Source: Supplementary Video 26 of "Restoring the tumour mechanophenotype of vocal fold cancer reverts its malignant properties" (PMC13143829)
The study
The authors compare patient-derived vocal fold cancer cell lines from an early (T1, UT-SCC-11) and an advanced (T3, UT-SCC-103) tumour with non-cancerous human keratinocytes (HaCaT), and test how laminin-binding integrins and mechanical stimuli affect them.

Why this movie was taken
It belongs to a set in which monolayers of each cell type are filmed with control IgG or with antibodies blocking α3, α6, α3 plus α6, or β1 integrin, and motion is measured by particle image velocimetry. Here T1 cells are on plastic coated with collagen I and fibronectin, in growth medium with the α6-blocking antibody P5G10 (10 µg/ml). The view is a single greyscale panel without fluorescent markers, from an Incucyte S3 at ×20, one image every 10 min for a stated 24 h; the printed clock runs from 0 h to 22 h 40 min in the usable frames. No scale bar is visible. The file repeats frames, so many consecutive frames are identical.

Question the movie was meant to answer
How do T1 cells in a monolayer move, individually and relative to their neighbours, over about a day with α6 integrin blocked?

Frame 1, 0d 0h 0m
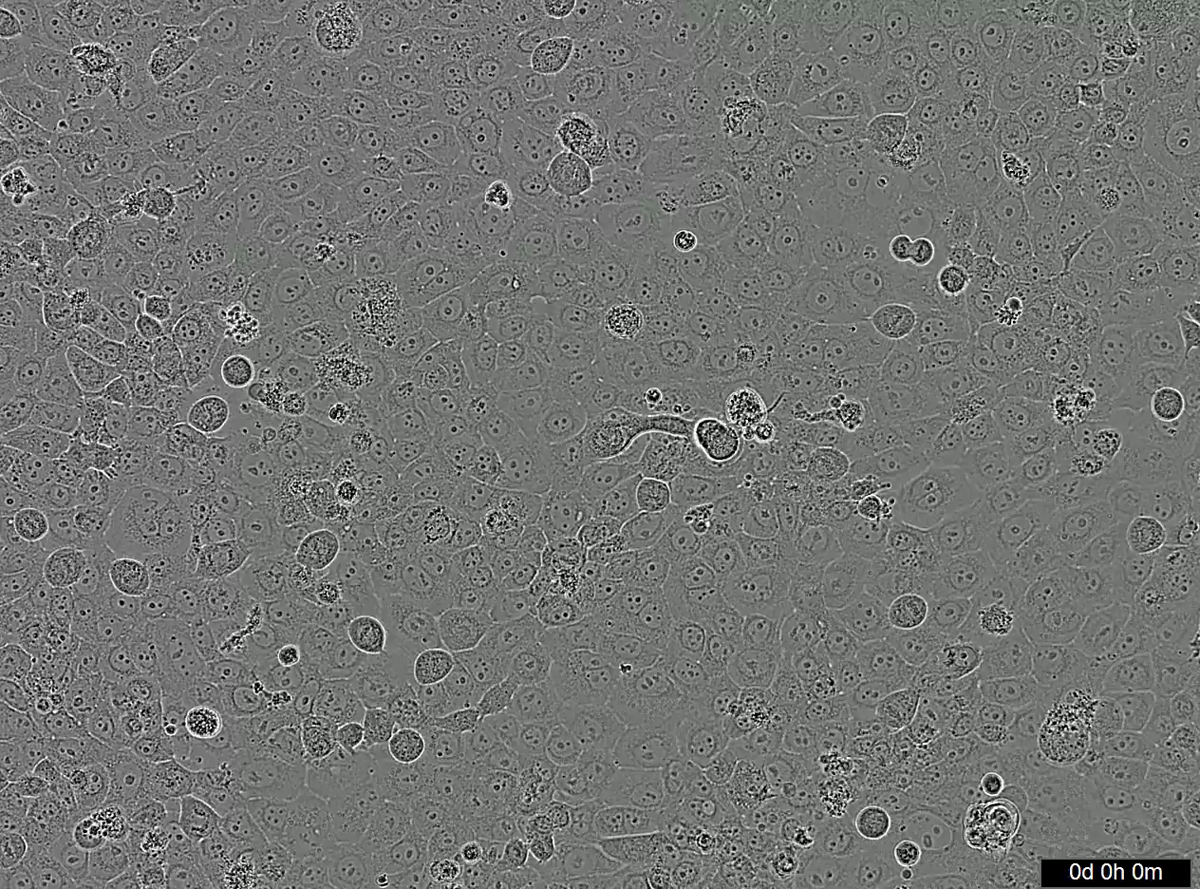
These T1 vocal fold cancer cells form a nearly continuous epithelial sheet, in which each cell's movement depends on its grip on the matrix below and its ties to its neighbours. In keratinocyte-type cells generally, α6β4 integrin anchors keratin filaments to laminin through hemidesmosomes, α3β1 and α6β1 link laminin to actin, and cadherin junctions and desmosomes couple neighbours. The coating supplies collagen I and fibronectin, so any laminin here probably comes mainly from the cells. Blocking α6 should therefore weaken laminin anchorage while leaving α3β1 and the collagen- and fibronectin-binding integrins available. The test is whether cells then stay put, slip past one another or flow together.

At time zero the cells are mostly flat, polygonal and closely apposed, with clear nuclei and prominent nucleoli, so antibody treatment has not dispersed the sheet. Cell size varies, and one very broad cell appears to hold more than one nucleus, as is common in carcinoma lines. Scattered round, refractile cells may be entering mitosis or loosely attached; one tightly joined pair resembles a late division. Coarsely granular, shrunken bodies are probably dying cells. Near the centre, a cell extends a thick process toward a rounded neighbour. Motion cannot be judged yet.

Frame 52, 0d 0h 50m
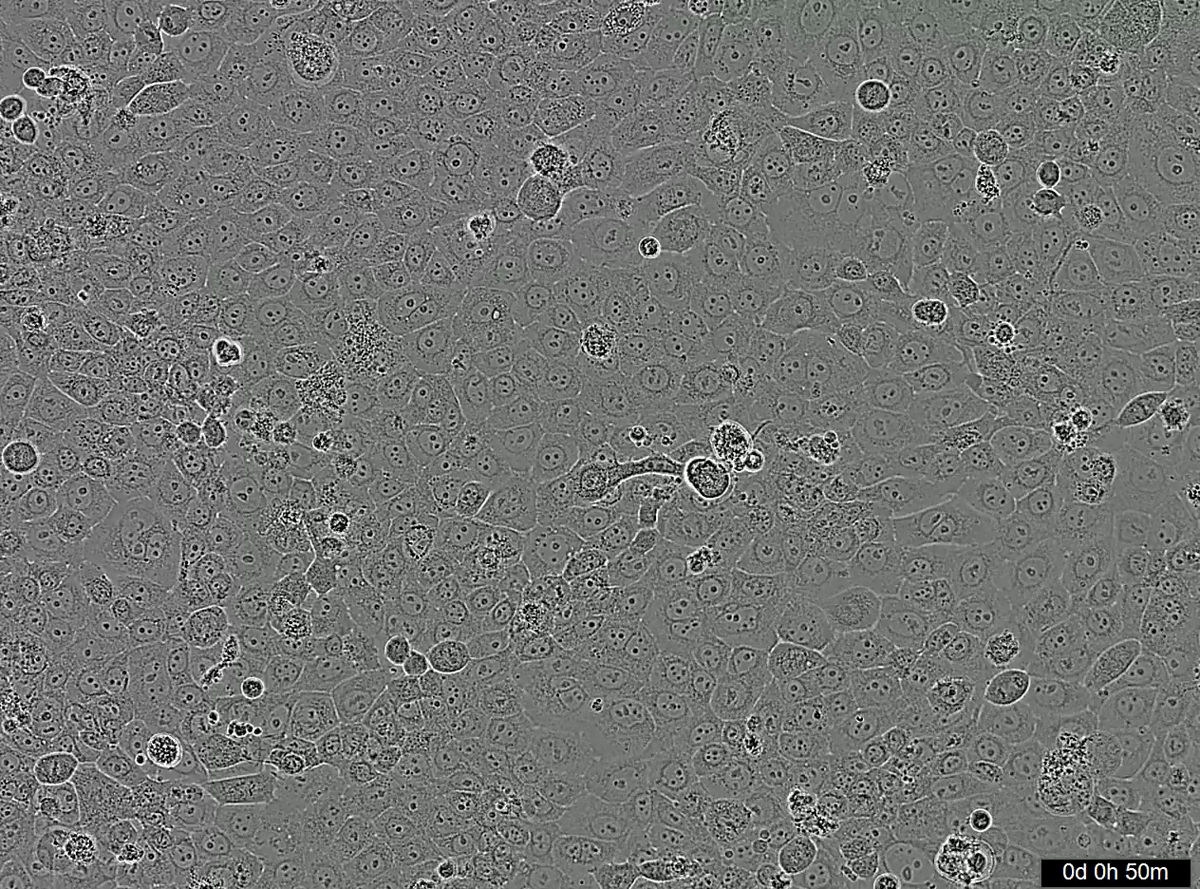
The monolayer is flowing as a connected sheet while its cells keep dividing. Over 50 min flat cells and the bodies attached to them move steadily in roughly one direction, by about one cell width, and local groups largely keep their neighbours. Marks fixed to the plate barely shift, so the cells are crossing their substrate and are not being carried by stage drift. With α6 blocked, these T1 cells evidently retain enough traction and junctional coupling to move together, probably through collagen- and fibronectin-binding β1 integrins, though a control is needed to attribute the speed to the antibody.

The tight pair in the first frame was indeed a late division: its daughters become angular within 20 min and then flatten back into the sheet. A nearby rounded cell divides by 10 min and its daughters respread similarly, while two others cleave only by 40 min. One of those, close to the first pair, does not complete the sequence: its two lobes draw back into a single knobbly body by 50 min. Many smooth round cells are therefore mitotic, and most daughters can regain substrate adhesion. The long-process cell and its rounded partner travel together, without division or spreading of that partner.

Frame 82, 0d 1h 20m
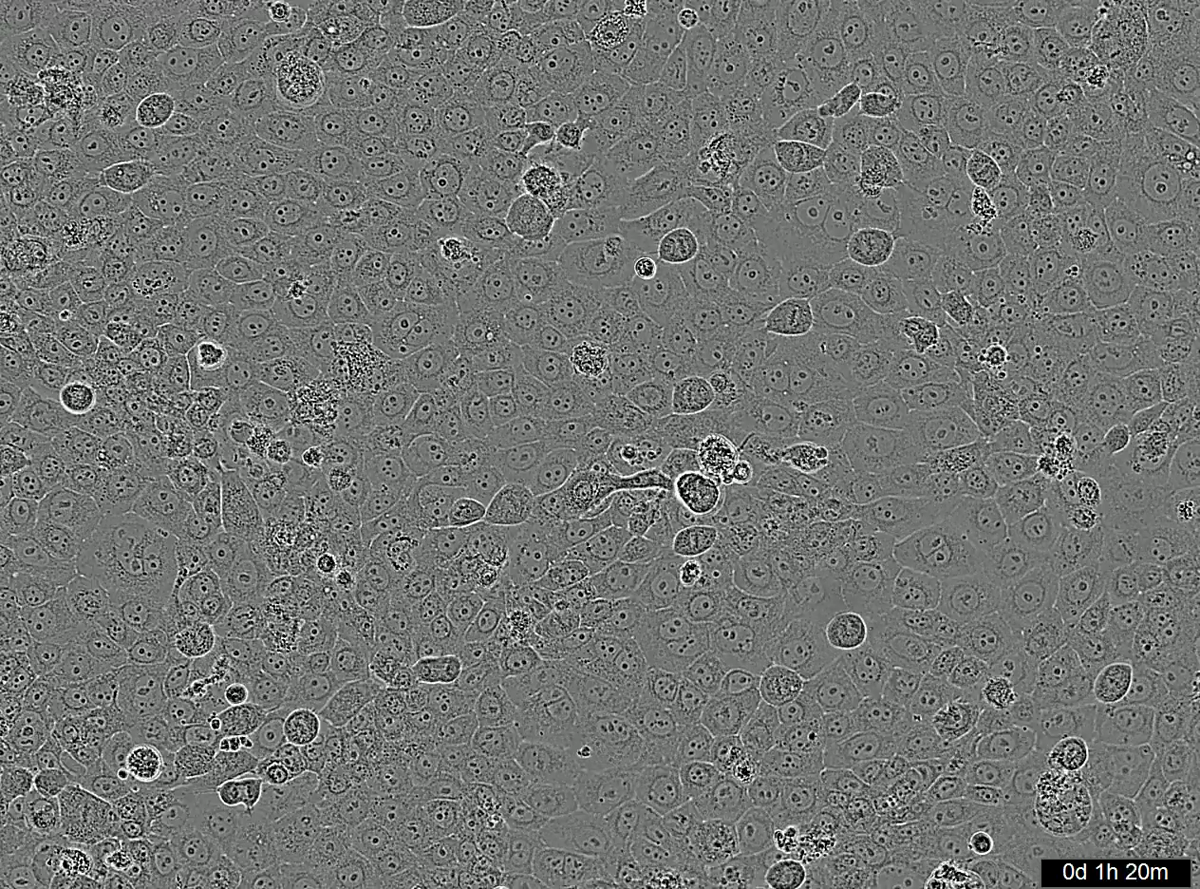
The sheet keeps flowing while its cells repeatedly release and regain their grip on the substrate to divide. A flat polygonal cell draws in within 10 min and is round and refractile by 1 h 10 min, without its neighbours pulling apart into an obvious gap. In other cells, entry into mitosis dismantles focal adhesions (PMC9106588), and RhoA-driven cortical contraction and osmotic swelling then round the cell, which probably applies here.

The reverse step is equally quick: a nearby oval cell has split by 1 h 0 min, and its daughters elongate, flatten and become hard to distinguish from the sheet by 1 h 20 min. α6 blockade therefore does not prevent respreading, consistent with adhesion through other integrins. The cell whose lobes drew back together behaves differently: it blebs at 1 h 10 min and is still ragged at 1 h 20 min, perhaps after failed cytokinesis.

Displacement direction changes gradually across the field, with neighbouring cells moving together. With the plate almost still, this is regional collective flow and not individual wandering. The rounded cell beside the long process remains undivided, so prolonged mitosis is less likely than weak attachment.

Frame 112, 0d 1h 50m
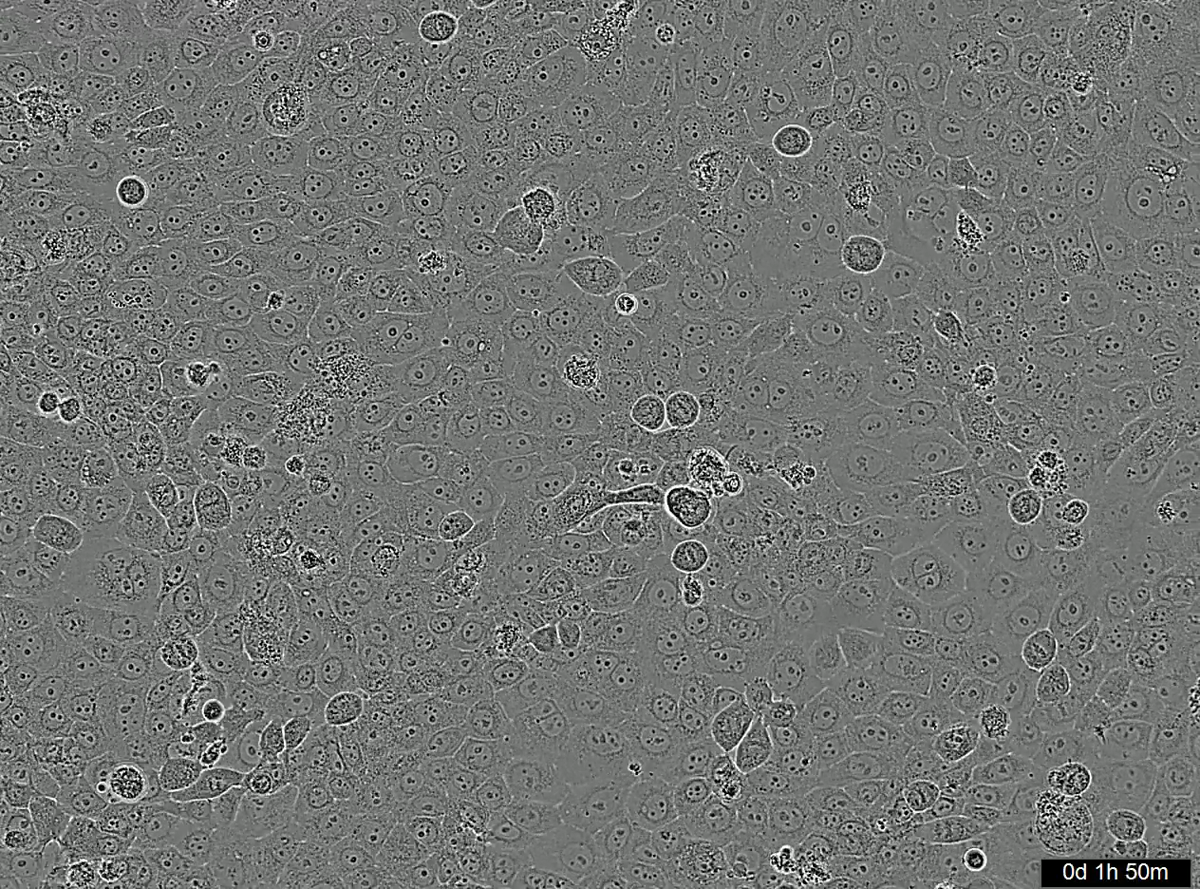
The sheet is absorbing a cluster of divisions without losing continuity. Above the process-bearing cell, two rounded cells have each split by 1 h 30 min; their daughters elongate and flatten by 1 h 40 min, and one pair has almost merged into the sheet by 1 h 50 min. Another round cell, to its lower right, stretches and divides into daughters that also flatten within this interval. Such fast respreading shows that useful adhesion persists under α6 blockade, probably through collagen- and fibronectin-binding integrins.

Just above the process-bearing cell, the new pair of round cells is not a division: a flatter neighbour rounds up beside an already rounded cell, so both are probably in mitosis.

Flat cells and attached bodies keep moving the same general way across an almost stationary plate, with more sideways motion in some regions. Neighbours stay grouped, so even the large shared component is collective flow. The process-bearing cell and its round partner still travel together.

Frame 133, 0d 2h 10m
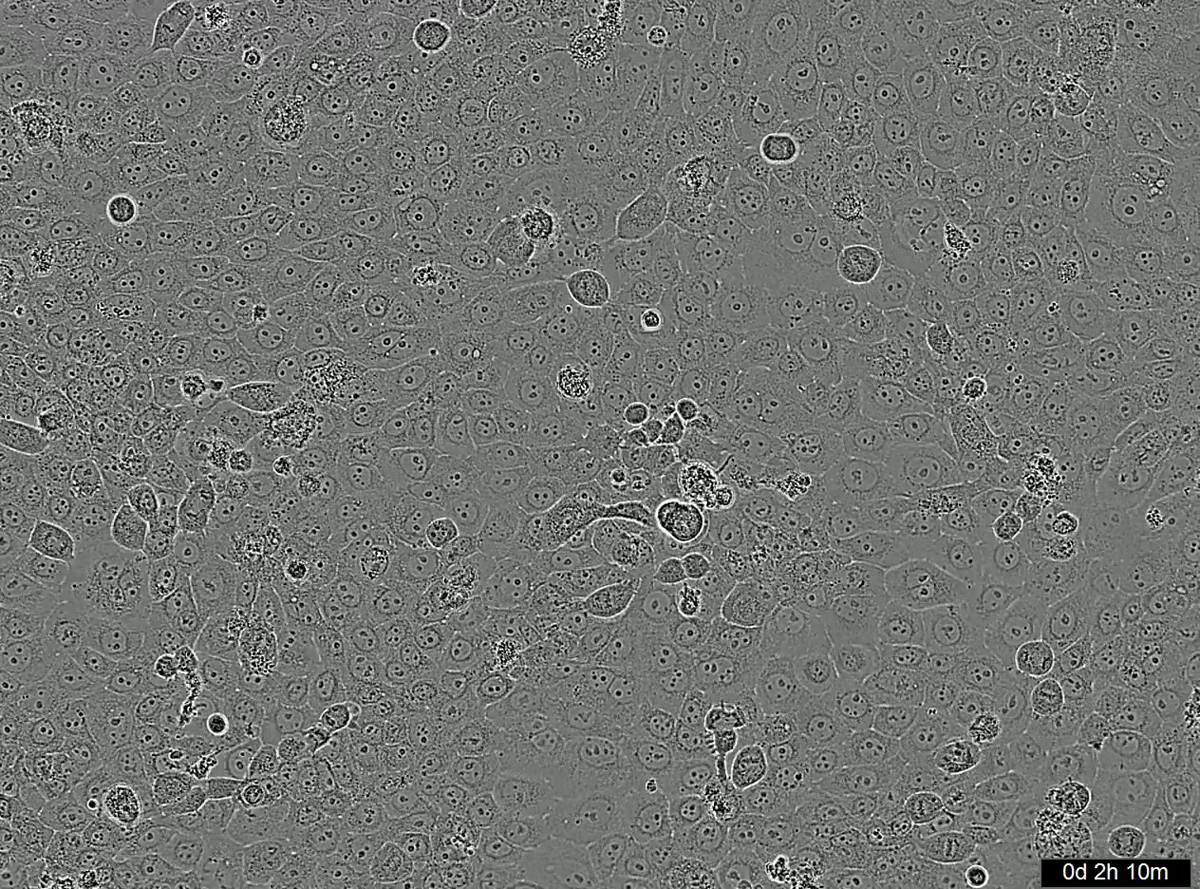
The sheet is still flowing together while several of its cells divide. The two round cells above the process-bearing cell stay whole at 2 h 0 min, then give way to a cluster of small daughters by 2 h 10 min. Both were therefore in mitosis, as suspected, and they divided within the same 10 min interval, perhaps by chance. The round cell below the process-bearing cell has split by 2 h 0 min, and its daughters are already widening against the substrate 10 min later, so adhesion still recovers rapidly under α6 blockade.

Farther up, a spindle-shaped cell finishes rounding, and a neighbour becomes more compact and sharply outlined, probably as it begins to detach for mitosis.

Flat cells keep a mostly shared direction, with regional sideways differences. One small refractile body instead moves against its neighbours, probably a dead or barely attached cell on top of the sheet, so its path does not report migration. The long process shortens and broadens, but its round partner remains undivided.

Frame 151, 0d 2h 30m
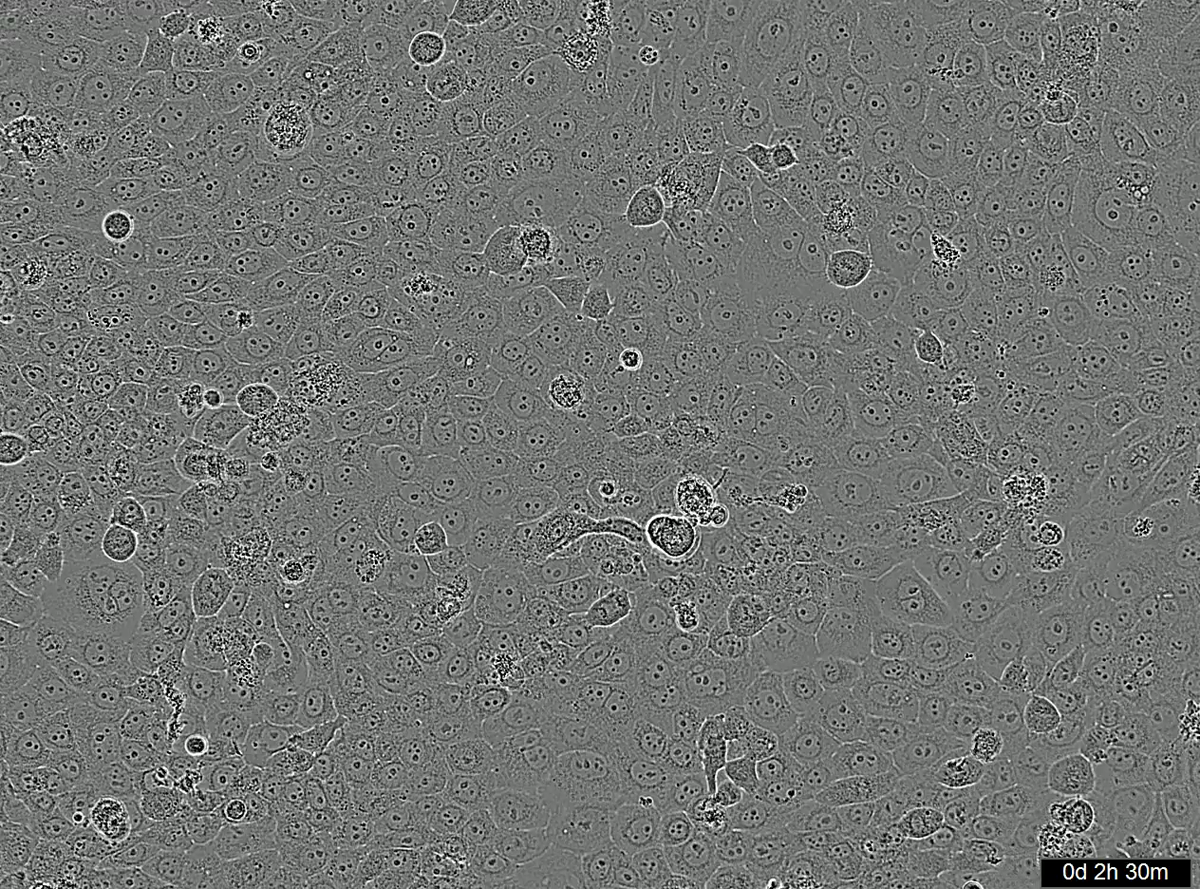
The sheet is taking back its latest daughters while new cells leave it to divide, so the cycle of losing and regaining grip continues under α6 blockade. The cluster above the process-bearing cell darkens and flattens by 2 h 20 min and has nearly merged with its neighbours by 2 h 30 min, as has the pair below it. This fits adhesion through non-α6 integrins.

Elsewhere, an oval cell higher in the sheet splits by 2 h 20 min, and its daughters become angular. Toward the lower right, a round cell gives way within 10 min to two elongated daughters that then flatten. The neighbour suspected of detaching for mitosis has now rounded up, and to the left a spindle-shaped cell does the same, with no lasting gap opening around either.

Flat cells still travel largely together, with regional sideways differences. One refractile body outpaces its neighbours, so it is probably loosely attached. The process-bearing cell stays joined to its undivided partner.

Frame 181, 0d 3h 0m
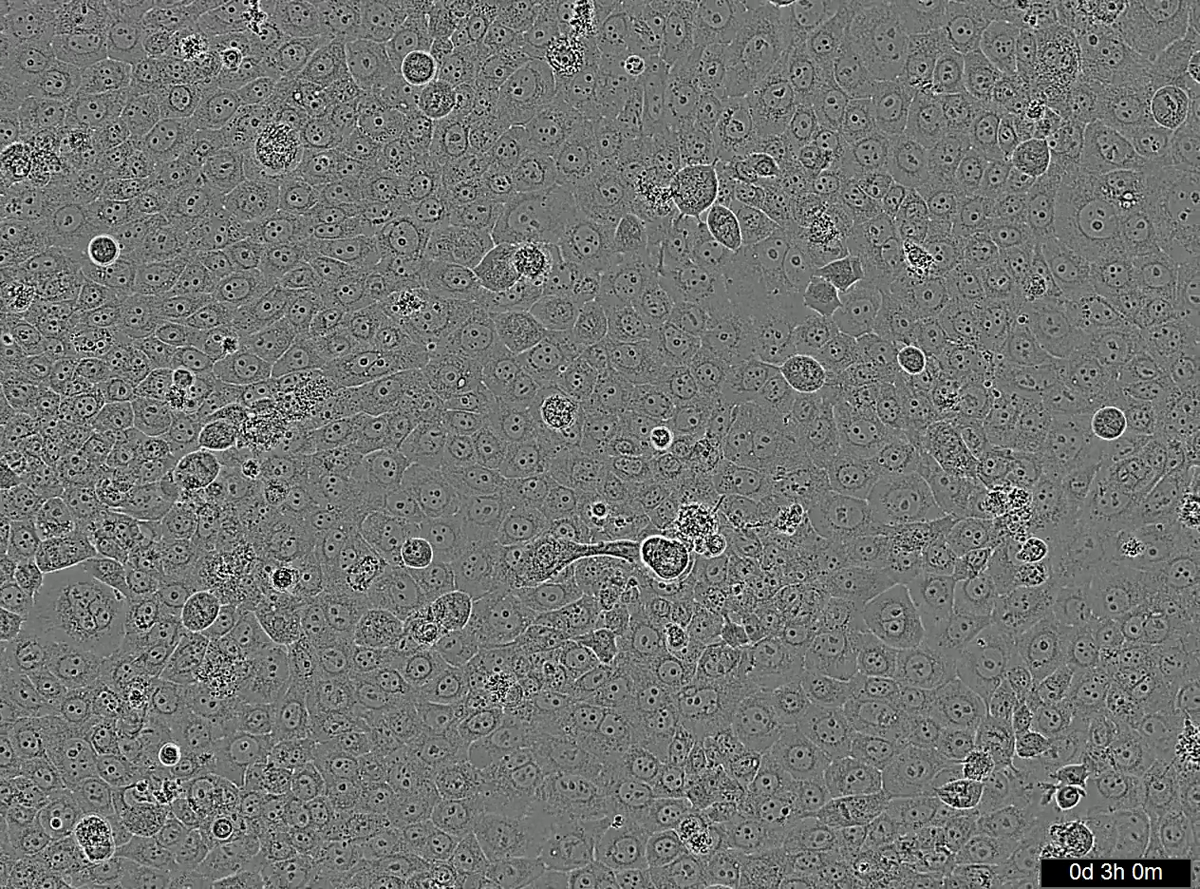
The sheet replaces several rounded cells with respreading daughters while still travelling as a coupled layer. Right of centre, a large round cell becomes irregular by 2 h 50 min and is two angular, flattening daughters at 3 h 0 min. A cell below the process-bearing cell's round partner has divided by 2 h 50 min and nearly flattens within another 10 min. Near the lower right, another has split by 3 h 0 min.

Between these, a flat cell narrows to a spindle at 2 h 40 min, then rounds while trailing a thin tail that shortens. This tail probably marks a remaining adhesion site, so release before mitosis is not all at once. Another cell, farther right, rounds within 20 min.

Neighbours largely keep their groupings, though cells at the lower left move more sideways. One refractile body again far outruns the sheet and also shifts across it, supporting weak attachment. The process thins, but the round partner remains undivided.

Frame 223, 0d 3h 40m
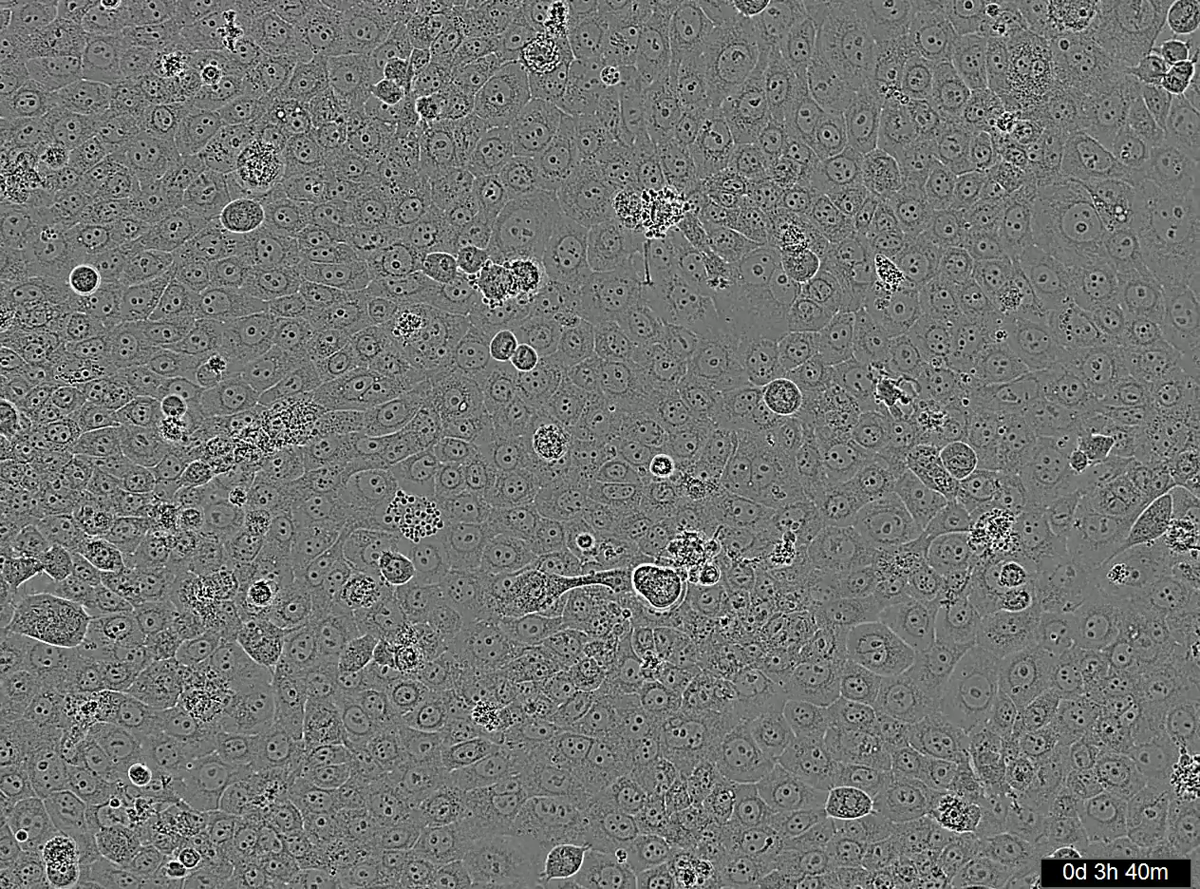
The sheet loses cells to death as well as gaining them by division, while its intact neighbours keep flowing together. Above the process-bearing cell, the large rounded cell beside granular debris breaks into a cluster of blebs between 3 h 20 min and 3 h 30 min, and a smaller round cell to its lower right becomes ragged over the same interval. This resembles apoptosis, perhaps after failed mitosis or loss of anchorage; one antibody-treated movie cannot link it to α6 blockade. Rounding is therefore not always followed by division.

Division still succeeds nearby. A cell that rounds by 3 h 10 min shows a central band, probably aligned chromosomes, at 3 h 20 min and has two round daughters by 3 h 40 min. The oval cell beneath the dying one splits by 3 h 20 min, and its daughters flatten. The tailed cell becomes rounder but remains undivided.

At the lower left, the broad multinucleated cell contracts markedly, either releasing for mitosis or beginning to die.

